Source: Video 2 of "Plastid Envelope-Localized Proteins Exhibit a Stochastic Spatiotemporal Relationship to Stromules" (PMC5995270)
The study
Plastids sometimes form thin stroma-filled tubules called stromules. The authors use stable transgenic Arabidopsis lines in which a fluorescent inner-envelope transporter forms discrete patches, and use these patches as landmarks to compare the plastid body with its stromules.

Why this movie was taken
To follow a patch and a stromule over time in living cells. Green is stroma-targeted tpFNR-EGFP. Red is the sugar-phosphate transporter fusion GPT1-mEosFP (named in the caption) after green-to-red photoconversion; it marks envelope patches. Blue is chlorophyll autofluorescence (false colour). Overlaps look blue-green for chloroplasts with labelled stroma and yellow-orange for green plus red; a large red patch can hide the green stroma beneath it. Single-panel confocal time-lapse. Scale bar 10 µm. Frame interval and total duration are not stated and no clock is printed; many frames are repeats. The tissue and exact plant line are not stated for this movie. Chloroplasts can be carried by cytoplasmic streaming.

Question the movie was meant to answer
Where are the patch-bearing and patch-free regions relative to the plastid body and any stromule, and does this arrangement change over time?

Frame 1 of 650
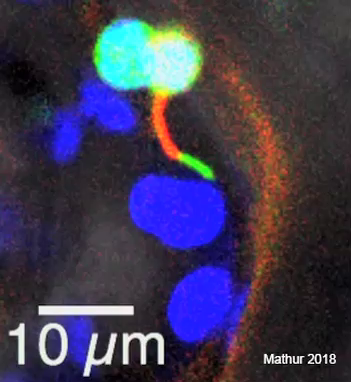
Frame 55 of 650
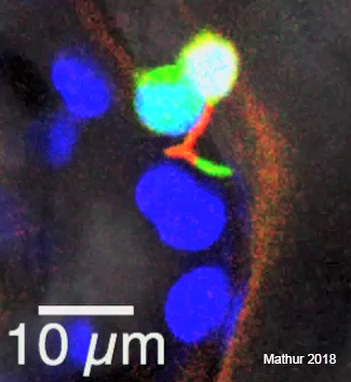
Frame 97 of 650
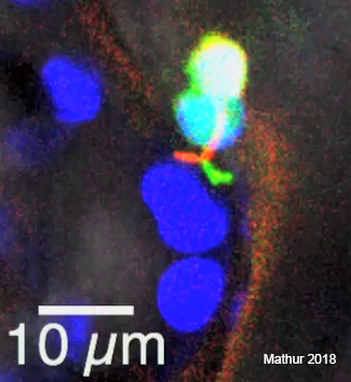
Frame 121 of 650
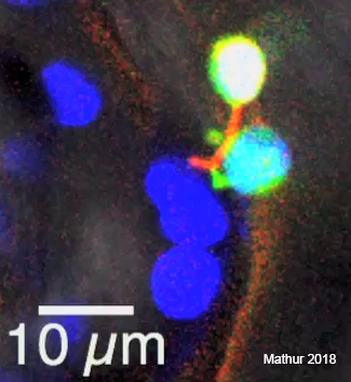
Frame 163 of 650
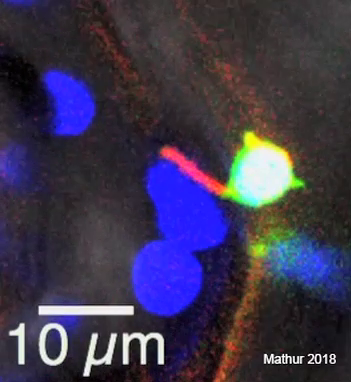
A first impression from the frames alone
Green, patch-free regions could hold unconverted GPT1-mEosFP. The notes read tubule with stroma signal but no red as lacking a GPT1 patch. However, mEosFP is green before photoconversion, so unconverted GPT1-mEosFP would look like tpFNR-EGFP. The sharp red/green boundary in frames 1-97 could then be a patch edge or the edge of the converted membrane. The companion, which has stroma signal and no red, could likewise be unconverted rather than patch-free. If the boundary is a conversion edge, its persistence means inner-envelope GPT1 mixes very little along one continuous tubule. That would be a different and possibly stronger result than patch exclusion. The frames show the boundary. The green-to-red chemistry is established. Which reading applies is open.

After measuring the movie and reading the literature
Green stromule tip: probably a patch edge
A plastid tubule is red along its shaft and green at its tip, and the evidence favours the red transporter patch ending there over the green tip holding unconverted transporter, although no movie tests this directly.

First, what could not be tested. A pre-conversion image, a second conversion of the whole field, or GPT1 on another tag would decide between the two readings. None is in the files, so the conclusion is an inference.

A stromule is a thin tubule drawn out of a plastid. Here one tubule has a shaft red with the transporter GPT1-mEosFP and a green tip. In 8 of 8 distinct images measured, the red shaft is 6.1-7.5 um and the green tip 3.3-3.6 um. The colours swap over about one tubule width, wider than the tubule's own side edge in all 8. The file holds 109 distinct images. The green lobe stays compact while a red branch grows beside it, and green is last seen at the base of the same plastid. A second, green stromule later leaves this strongly red plastid and shows no rise in red: ratio 0.146 early, 0.150 late.

The first reader asked whether green regions hold GPT1-mEosFP never converted. The worry is fair. The same laboratory warned in 2008 that a fixed exposure can leave unconverted protein and mislead, and this paper admits partial conversion. But the light was violet-blue epi-fluorescence, with no regional conversion described. I infer that it would convert neighbouring micrometres alike. If so, the little red in the tip allows unconverted GPT1 to supply about 5% of displayed tip green, and about 2% in the second stromule. That sum assumes equal conversion and a linear display, so it cannot exclude a local edge.

Layout speaks against one exposure edge: a red and a green stromule on one plastid in Movie 1, a green gap between red lengths in Movie 3, and alternation in Figures 2G and 3B,D. Stromal EGFP already predicts green where red is absent. The paper reports 39.2% of 1,624 chloroplasts without convertible label, in the related TPT1 line, so a patch-free companion would be ordinary. A companion that arrived unexposed is not excluded.

Some measurements go the other way. Green regions keep 0.13-0.20 of shaft red, which thin GPT1 or bleed-through could give. Green regions are red-poor in only 2 of 3 other movies. In Movie 4 the gap called patch-free is redder on screen than its flanks in 9 of 9 frames. There, green may mark more stroma, bleed-through or a less converted patch. The paper itself links bright red to low stroma.

I conclude that this boundary is most likely a patch edge. The conversion-edge reading, with its claim of poor GPT1 mixing, stands at about 5%.

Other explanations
(a) Local conversion edge, unconverted GPT1 in the tip, little mixing: about 5%. For: mEosFP is green before conversion; tip green is far brighter than shaft green; no direct test excludes it. Against: wide-field conversion in Methods; alternating segments; a green stromule beside a red one. Stroma already predicts green in the tip. 
(b) Partial conversion leaves some green mEosFP wherever there is red: likely true, but predicts orange-yellow red zones, not red-poor green ones. 
(c) Companion unconverted (arrived from outside the exposed field or less exposed): about 15%, untested; plastids coloured differently with mEosFP are known. 
(d) Thin diffuse GPT1 in green regions: about 40%, compatible with the best reading; tip red 0.14-0.25 of shaft, EGFP bleed-through not separable. 
(e) Patch crowding or low stroma adds to the contrast: about 60% as a contributor. In Movie 4 the gap is redder on screen than its flanks in 9 of 9 frames (e.g. R/G 225/254 against 208/155 at frame 80; 220/255 against 193/144 at frame 100). More stroma, bleed-through, or a less converted patch could each give this; the last is not excluded there. 
(f) The green tip belongs to the companion (they touch in 115-139): about 10%. Against: it joins the red shaft from frame 1 with the companion elsewhere, and green is last seen at the patch-bearing plastid's base in 157-163.

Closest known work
PMC5995270 (source, opened): same boundaries, read as patch against green stroma; conversion edge not discussed in what I read. PMC2557004 (nearest for the concern; opened by extract): same group and D filter; conversion passes through yellow-orange, cells or chosen regions can be converted, and a fixed exposure may leave 'non-converted proteins within a cell and lead to erroneous conclusions'. Cytosol and actin, not envelopes. PMC4719081 (opened by extract): stromal mEosFP plastids come out green, yellow or red; envelope fusions clump and form large patches. It does not treat red and green lengths of an inner-envelope fusion. Left as new: only the application of that known caveat to these green segments, and the Movie 4 measurement. Other search hits were not opened.

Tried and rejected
Boundary width as a test: both sides are clipped, and a patch edge and a conversion edge predict the same width, so it does not decide. Rim against fill in the companion: not measurable, green saturated at about 254. Movie 1 over time: green stromule stays at 202-213 while red stromule fades from 173 to below threshold; shows red fading without green change, does not test conversion. The equal-conversion bound does not test local conversion. One Movie 3 measuring box (frame 799) fell on background and is dropped. No frame interval, so no diffusion bound.

